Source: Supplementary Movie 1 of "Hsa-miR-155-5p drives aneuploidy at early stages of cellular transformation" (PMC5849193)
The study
The authors change miR-155 levels in human cells, including U2OS osteosarcoma cells and dermal fibroblasts undergoing transformation in culture, and examine mitosis and chromosome number.

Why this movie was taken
It is one of a pair of live recordings comparing U2OS cells infected with a control lentivirus (LV CTRL, Movie 1) with cells infected with a lentivirus expressing miR-155 (LV miR-155, Movie 2). The file has no caption or condition label; it is taken to be the control, but this is not certain. The cells stably express histone H2B fused to yellow fluorescent protein, shown in green, which marks chromosomes and DNA; spindle and cell outline are not labelled. Single panel, 40X oil objective, 37°C, one image every 5 min. The printed clock runs from T0 to 95 min. For their timing measurements the authors set T = 0 at prometaphase; they do not say which cell in view this refers to. No scale bar is visible.

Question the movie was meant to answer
How do the chromosomes move and arrange themselves as these cells go through mitosis, and how long does it take?

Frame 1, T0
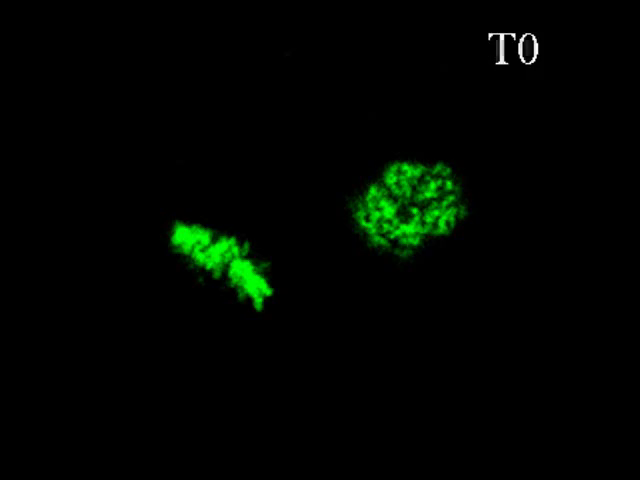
Two neighbouring U2OS osteosarcoma cells are in mitosis at different stages, and H2B-YFP, built into their nucleosomes, reports only where the DNA is and how tightly it is packed. In human cells generally, condensin compacts replicated chromosomes in prophase, the nuclear envelope then breaks down, and spindle microtubules capture kinetochores and move the chromosomes to the equator. The spindle checkpoint holds back the anaphase-promoting complex until kinetochores are attached; separase then cuts cohesin and sister chromatids part. The recording tests how promptly and accurately this happens, probably in control cells, as a baseline for raised miR-155.

One cell has already gathered its chromosomes into a metaphase-like plate seen edge-on, a dense bar with a ragged outline and a notch partway along. Short projections are probably chromosome arms or chromosomes not yet fully aligned, so one frame cannot show whether alignment is complete. Its neighbour is earlier: its chromatin is condensed into coarse clumps and threads spread over a rounded, lobed area, with no plate. That fits late prophase or early prometaphase; the envelope is unlabelled, so its breakdown can only be inferred. The dark central gap could be a nucleolar remnant or space taken by the forming spindle. This cell is probably the one that sets T0.

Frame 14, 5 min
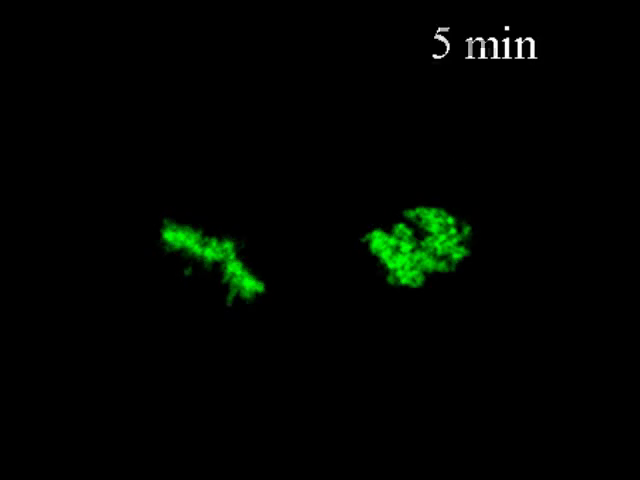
The earlier cell has now moved convincingly into prometaphase. Its chromosomes have drawn into a smaller, denser mass with an angular edge, and the central gap has opened to one side, leaving a horseshoe. In other human cells, early prometaphase chromosomes often form a ring around the growing spindle, so the gap is now more likely spindle space than a nucleolar remnant, though without labelled tubulin this is a guess. Envelope breakdown has probably occurred, freeing chromosomes for microtubule capture. The whole mass also shifted, while its neighbour hardly moved, which suggests cell rounding or spindle movement, not stage drift.

The neighbour remains in metaphase: its plate is thinner and bent at the former notch, with no separation of sisters. Thinning fits tighter alignment, but tilt or focus could contribute. A small H2B-positive speck lies off the plate, where only a faint trace was visible before; it may be an unaligned chromosome or an arm crossing the focal plane. If its kinetochores are unattached, the checkpoint would still be delaying anaphase.

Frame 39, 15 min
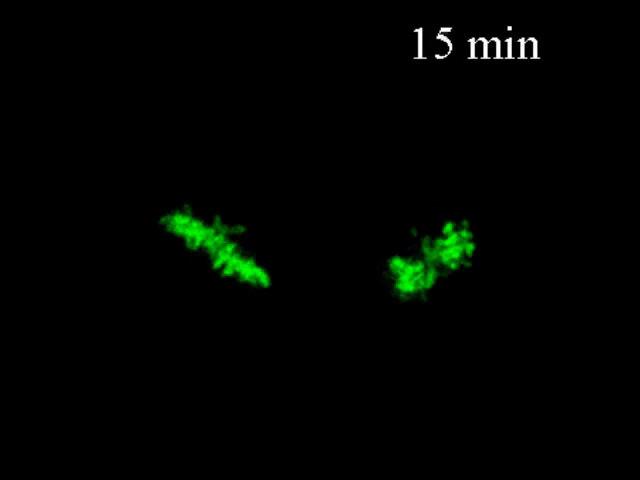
The prometaphase cell is moving its chromosomes off the open ring and probably toward an equator, but the change looks larger than it is. At 10 min they were still in a loose ring with individual chromosomes standing out at the rim; by 15 min two dense lobes joined by a thinner waist remain. Its in-plane H2B signal fell by about 40% from 5 to 15 min while its neighbour's did not, so many chromosomes left the imaged plane instead of packing into the band. The lobes are therefore probably two sides of a chromosome ring around the spindle, tilting and optically sectioned, which supports the spindle-space reading of the gap. Kinetochore motors and growing microtubules may be driving congression as well. Anaphase could also give two masses, but these are ragged, still connected and only minutes past a scattered state. A faint H2B-positive speck remains outside the band, perhaps an unaligned chromosome.

The neighbour stays in metaphase. Its plate has straightened and its earlier speck has gone, having joined the plate or left focus, but a projection now extends from the opposite face. Without sister separation, the checkpoint may still be unsatisfied.

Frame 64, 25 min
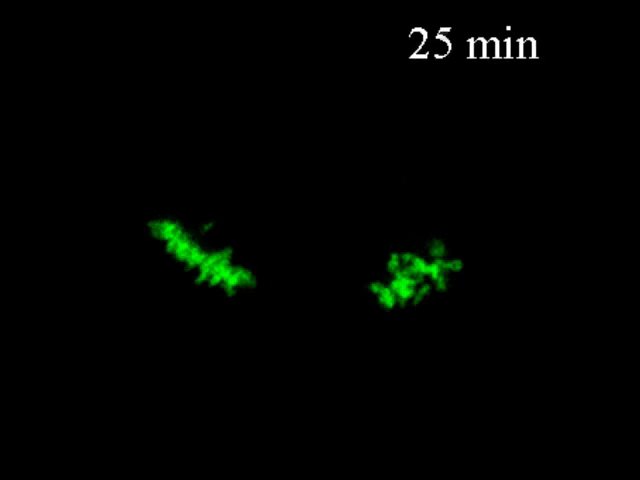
Neither cell has passed the checkpoint. In the metaphase cell, the projection has separated from the plate as a rod-shaped piece about the size of a chromosome, now reduced to a small, dim fragment beyond a clear gap. It is probably a chromosome that left or never properly joined the plate and is partly out of focus, although a link above or below this plane could be hidden. If its kinetochores lack stable attachment, it could keep the anaphase-promoting complex restrained, consistent with at least 25 min in metaphase without sister separation. One half of the plate is also more ragged, with arms protruding from both faces.

The prometaphase cell's chromosomes are probably still arranged around a tilted spindle, mostly above or below this plane. Its two lobes narrowed into a band by 20 min, then gave way to a looser cluster with resolvable chromosomes and gaps, while its in-plane H2B signal fell to less than half of its 5 min level and its neighbour's held steady. The loosening is therefore largely a thinner sample of the chromosomes and cannot be read as congression reversing. Because the lobes did not move apart, anaphase is now unlikely. Both cells moved in the same direction, probably through stage drift.

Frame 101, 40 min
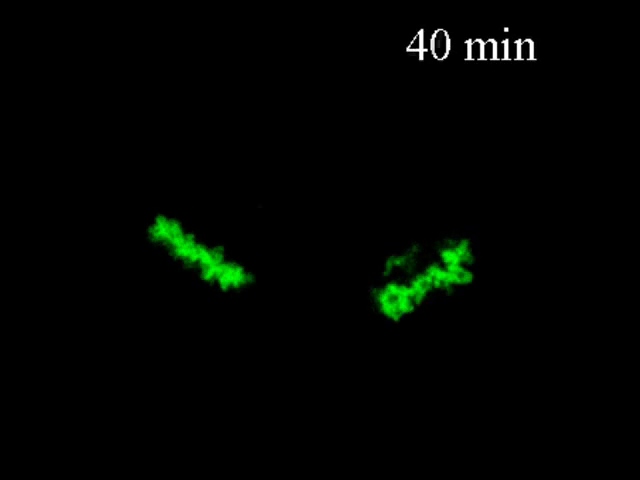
The later cell's chromosomes now lie mostly along an equator but do not yet form a complete plate. By 30 min its in-plane H2B signal had risen by about half while its neighbour's barely changed, so tilt or focus brought chromosomes back into view as well as any congression. The cluster lengthened, with fragments off one face, then became a thinner bar with bulky ends: one curled around a dark centre, the other forked. In HeLa cells, congressing chromosomes form a ring at the equator before filling in as a plate [PMC5832872], and a tilted ring cut by the focal plane could give such ends. A forked plate can also come from a spindle with extra poles, which unlabelled tubulin cannot settle. Dim H2B-positive chromatin off one face at 40 min may be unaligned chromosomes or out-of-focus parts of the ring. Forty minutes without a plate is slow: HeLa controls went from envelope breakdown to anaphase in a median of 42 min [PMC5732777].

The metaphase cell has lost its detached piece: a projection reached toward that site at 30 min and was gone by 35, so the chromosome probably rejoined the plate or left focus. The plate is now more compact, yet its sisters remain together, so visible alignment has not yet triggered anaphase.

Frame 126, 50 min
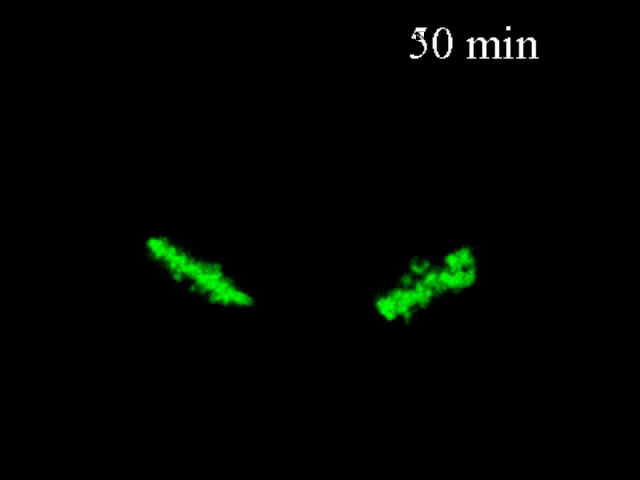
The later cell is making real progress with congression: most of its chromosomes now form one continuous, thicker plate. By 45 min the curled end had closed into solid chromatin, and the fork at the other end has since narrowed to a small gap. That favours late-aligning chromosomes or a tilted ring over extra spindle poles, without excluding them. The dim chromatin off one face sharpened into a compact, chromosome-sized piece and now lies close to the plate, probably being carried in by kinetochore motors, though refocusing could explain the brightening. While any such chromosome lacks proper attachment, the checkpoint should hold.

The metaphase cell's plate has become slimmer with tapered ends, but small H2B-positive bits protrude from one face, either arms or chromosomes not quite settled. Its sisters remain together after at least 50 min. The whole plate shifted sideways while its neighbour barely moved, so its spindle or cell probably moved, perhaps through dynein pulling at the cortex.

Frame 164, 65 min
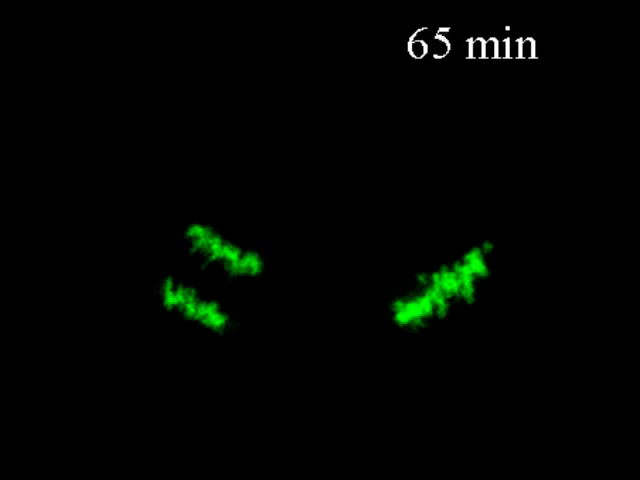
The metaphase cell has satisfied its checkpoint and entered anaphase. At 60 min its chromosomes still formed one plate, now straighter and blunter-ended; by 65 min two roughly parallel, similar-sized sets of chromatids lie well apart. The anaphase-promoting complex has presumably triggered securin and cyclin B destruction, freeing separase to cut cohesin. Shortening kinetochore fibres and an elongating spindle then probably pull the sets apart. Chromatid arms trail toward the midzone, as expected when kinetochores lead. No continuous bridge or isolated laggard is visible in this plane, so the earlier stray chromosome was probably incorporated, though H2B-YFP cannot confirm equal chromosome numbers.

The later cell stays unseparated, consistent with each cell running its own checkpoint. Its off-plate piece merged with the plate by 55 min; the plate loosened at 60, then became a straighter, denser bar. Arms still protrude, and a small speck sits at one tip, so alignment is nearly but not clearly complete. The closing fork further weakens the extra-pole idea.

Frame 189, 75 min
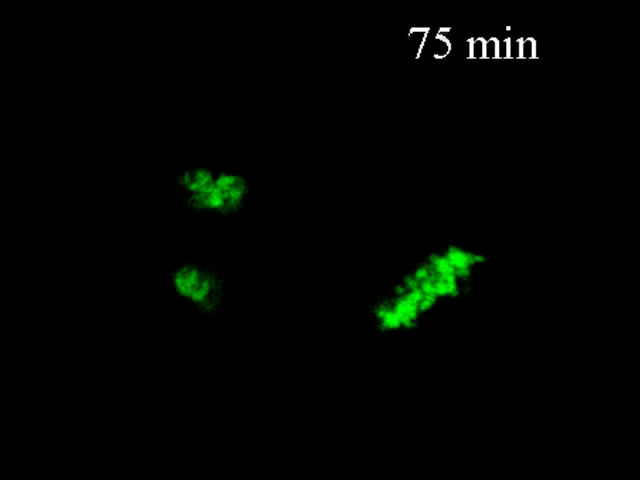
The anaphase cell has carried its sister chromatids through late anaphase and is probably entering telophase. The gap between the two sets roughly doubled by 70 min, then changed little by 75, so most visible separation came early; a tilting division axis would hide some of the later movement. Each set has changed in outline from a bar to a compact, rounded or lobed mass, as expected when chromosomes cluster near the poles and nuclear envelopes begin to reassemble, although a tilted bar cut by the focal plane can look the same. At 70 min one set was dim and its sister bright; by 75 the first had regained more than twice its in-plane H2B signal and the other had lost more than half. This exchange means the sets are moving through focus, probably as the division axis rocks, so the dimming is not evidence of decondensation and their unequal areas do not show unequal segregation. Both sets then shifted together while the neighbour barely moved, suggesting movement of the dividing cell; cytokinesis is unlabelled. No bridge or laggard is visible in this plane.

The later cell remains in a metaphase-like state, its plate broader and looser. Its tip speck now appears joined as a pointed projection, but sisters have not separated 75 min after T0, so its checkpoint is probably still active.

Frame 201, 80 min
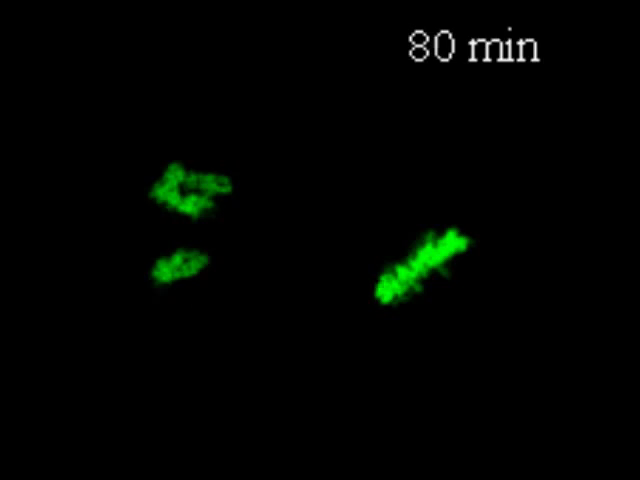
The later cell still holds its sisters together in a straight, continuous metaphase plate, close to ready but not released by the checkpoint at 80 min. The broad, loose band has become straighter and more even, and the pointed projection at its tip has been drawn in or left focus. Balanced pulling on paired sister kinetochores probably produces this, but the plate is only about a tenth thinner than at 75 min. Chromatin in both cells also looks unusually smooth at this moment, so softer focus may hide gaps and arms, and the improvement could be partly apparent. Short, faint arms still protrude from both faces.

The divided cell continues probable telophase. One chromatin set has opened into a ring-like mass around a dark centre, while the other is a compact oval. In human cells, segregated chromosomes often form such a ring around the spindle axis, so the sets may be similar rings viewed at different tilts. Their gap has shortened to about half, perhaps through spindle disassembly or rotation of the daughters. Their H2B-YFP signal recovered, so the earlier dimming was probably mostly focus, not decondensation.

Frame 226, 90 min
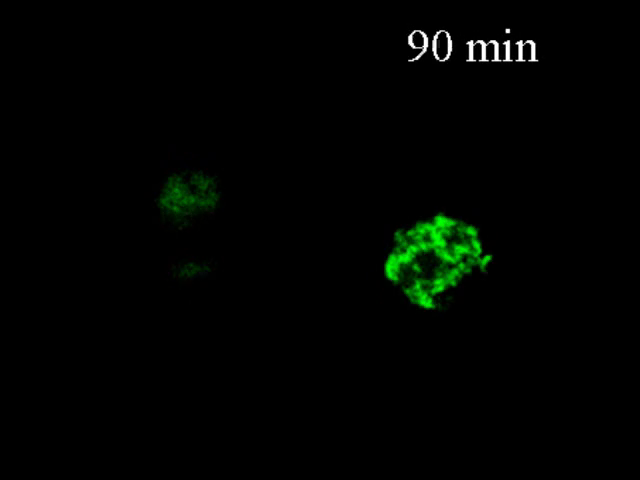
The later cell has probably begun anaphase, though its sisters are not yet cleanly apart. At 85 min the chromosomes were still one bar, forked at one end and looser at the other. By 90 min they form a broad frame around a dark centre, and over most of its length two dense bands run roughly parallel to the old plate, about half a plate length apart. That fits two sets of chromatids starting toward opposite poles after cohesin cleavage, with the joined ends and crossing strands being trailing arms or chromatids not yet free. A plate turned face-on, with chromosomes in a ring around the spindle axis, is the main alternative, because the rim is joined around most of its length. Single-plane H2B cannot tell trailing arms from chromatin bridges. A small piece projects from the rim, perhaps a chromosome or arm not gathered in.

In the divided cell, one chromatin set rounded and filled in while the other thinned to a bar, supporting similar rings at different tilts. The rounding fits nuclear reformation. Both then dimmed, the bar almost to nothing; decondensation may contribute, but such unequal loss points mainly to movement out of focus.

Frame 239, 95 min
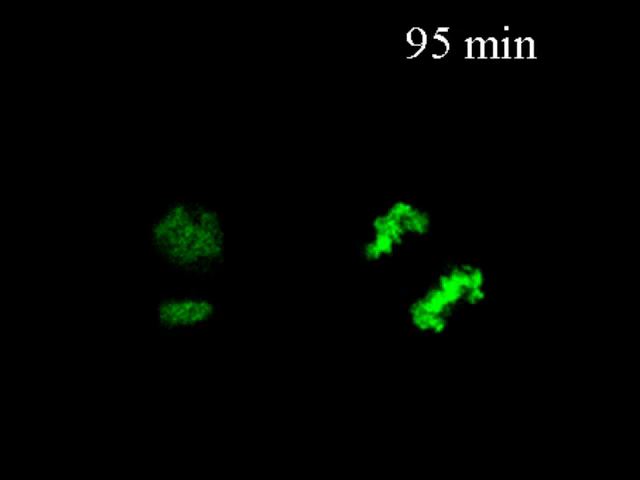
The later cell is now clearly in anaphase: two roughly parallel sets of chromatids lie well apart with a clear gap between them. The frame of chromatin seen at 90 min has resolved within 5 min into these two sets, its strands cleared from the midzone as expected if they were trailing arms or brief links. Sister separation therefore most likely began between 85 and 90 min, at least 80 min after this cell entered prometaphase, as cohesin was cleaved and the spindle pulled the sets poleward. The protruding piece is no longer separate, so it probably joined a set or left focus. No bridge or laggard shows in this plane. One set carries about one and a half times the in-plane H2B signal of the other, unlike the nearly matched sets when the first cell divided; tilt could explain this, so equal segregation cannot be confirmed or excluded.

The divided cell's chromatin sets brightened again as they shifted together, supporting focus as the main cause of their dimming. One is now rounded and more even, consistent with nuclear reformation and decondensation; the other remains a bar, probably seen more edge-on.

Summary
Mitotic cells compact their chromosomes, align them on microtubules and hold sisters together until the spindle checkpoint is satisfied and separase cuts cohesin. H2B-YFP shows only the chromosomes, so the molecular steps come from other work. Two U2OS cells divided out of step, consistent with each running its own checkpoint. One already had a metaphase-like plate at T0. A chromosome-sized piece lay off this plate at 25 min and was gone from view by 35; sisters separated between 60 and 65 min, moved apart until about 70, then formed compact masses. By 95 min one was rounded and more even, consistent with nuclear reformation. The other cell had clumped, condensed chromatin at T0 and was in prometaphase by 5 min. Much of its chromatin lay outside the imaged plane from 15 to 25 min, so its apparent gathering and loosening then are uncertain. It formed most of a plate by 50 min and kept one, tighter or looser, until 85. Anaphase most likely began between 85 and 90 min, leaving two clearly separated sets at 95.

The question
The movie answers partly. Chromosomes moved from a scattered mass (T0 to 10 min) through an uneven plate with off-plate chromatin (50 min) to a straighter plate (80 min), then parted within one or two frames (90 to 95 min). If the later cell sets T0, prometaphase to anaphase onset took about 80 to 90 min, long beside the 42 min median in HeLa controls [PMC5732777]. The other cell spent at least 60 min in metaphase; its start was not recorded. Its two sets at 65 min and masses at 80 and 95 min show the exit. Timing is limited to 5 min steps, one plane and two cells. The paper's other recording, probably its miR-155 partner, shows one cell that took about 145 to 150 min from prometaphase to anaphase and had chromatin pieces beyond its separating sets. That contrast fits slower, less complete alignment, but single examples cannot establish a miR-155 effect, nor can this movie show equal chromosome numbers or completed cytokinesis.

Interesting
1. The first cell kept its sisters together for at least 25 min after its stray piece disappeared, and its neighbour for about 35 min after most of its plate had formed. Weak attachments, slow checkpoint silencing or light stress could be responsible; strong illumination delays alignment and segregation in RPE1 cells [PMC10620154]. The delays are clear; the cause is not. Imaging Mad2 or cyclin B, adding an Mps1 inhibitor and reducing illumination would separate these.

2. A chromosome-sized piece separated from a formed plate, suggesting unstable attachment or loss of cohesion. I am moderately sure it was a chromosome and unsure that it truly detached, since links may lie out of focus. Z-stacks with labelled centromeres and microtubules would show this.

3. The later cell's plate had curled and forked ends at 40 min that closed before a two-way anaphase whose sets differed about 1.5-fold in visible H2B. This could be transient extra poles that clustered, which in other cancer cells favours missegregation [PMC2719800], but a tilted chromosome ring and a tilted anaphase are at least as likely. Labelled tubulin and centrosomes in three dimensions would decide, and following the daughters would reveal chromosome gain or loss.

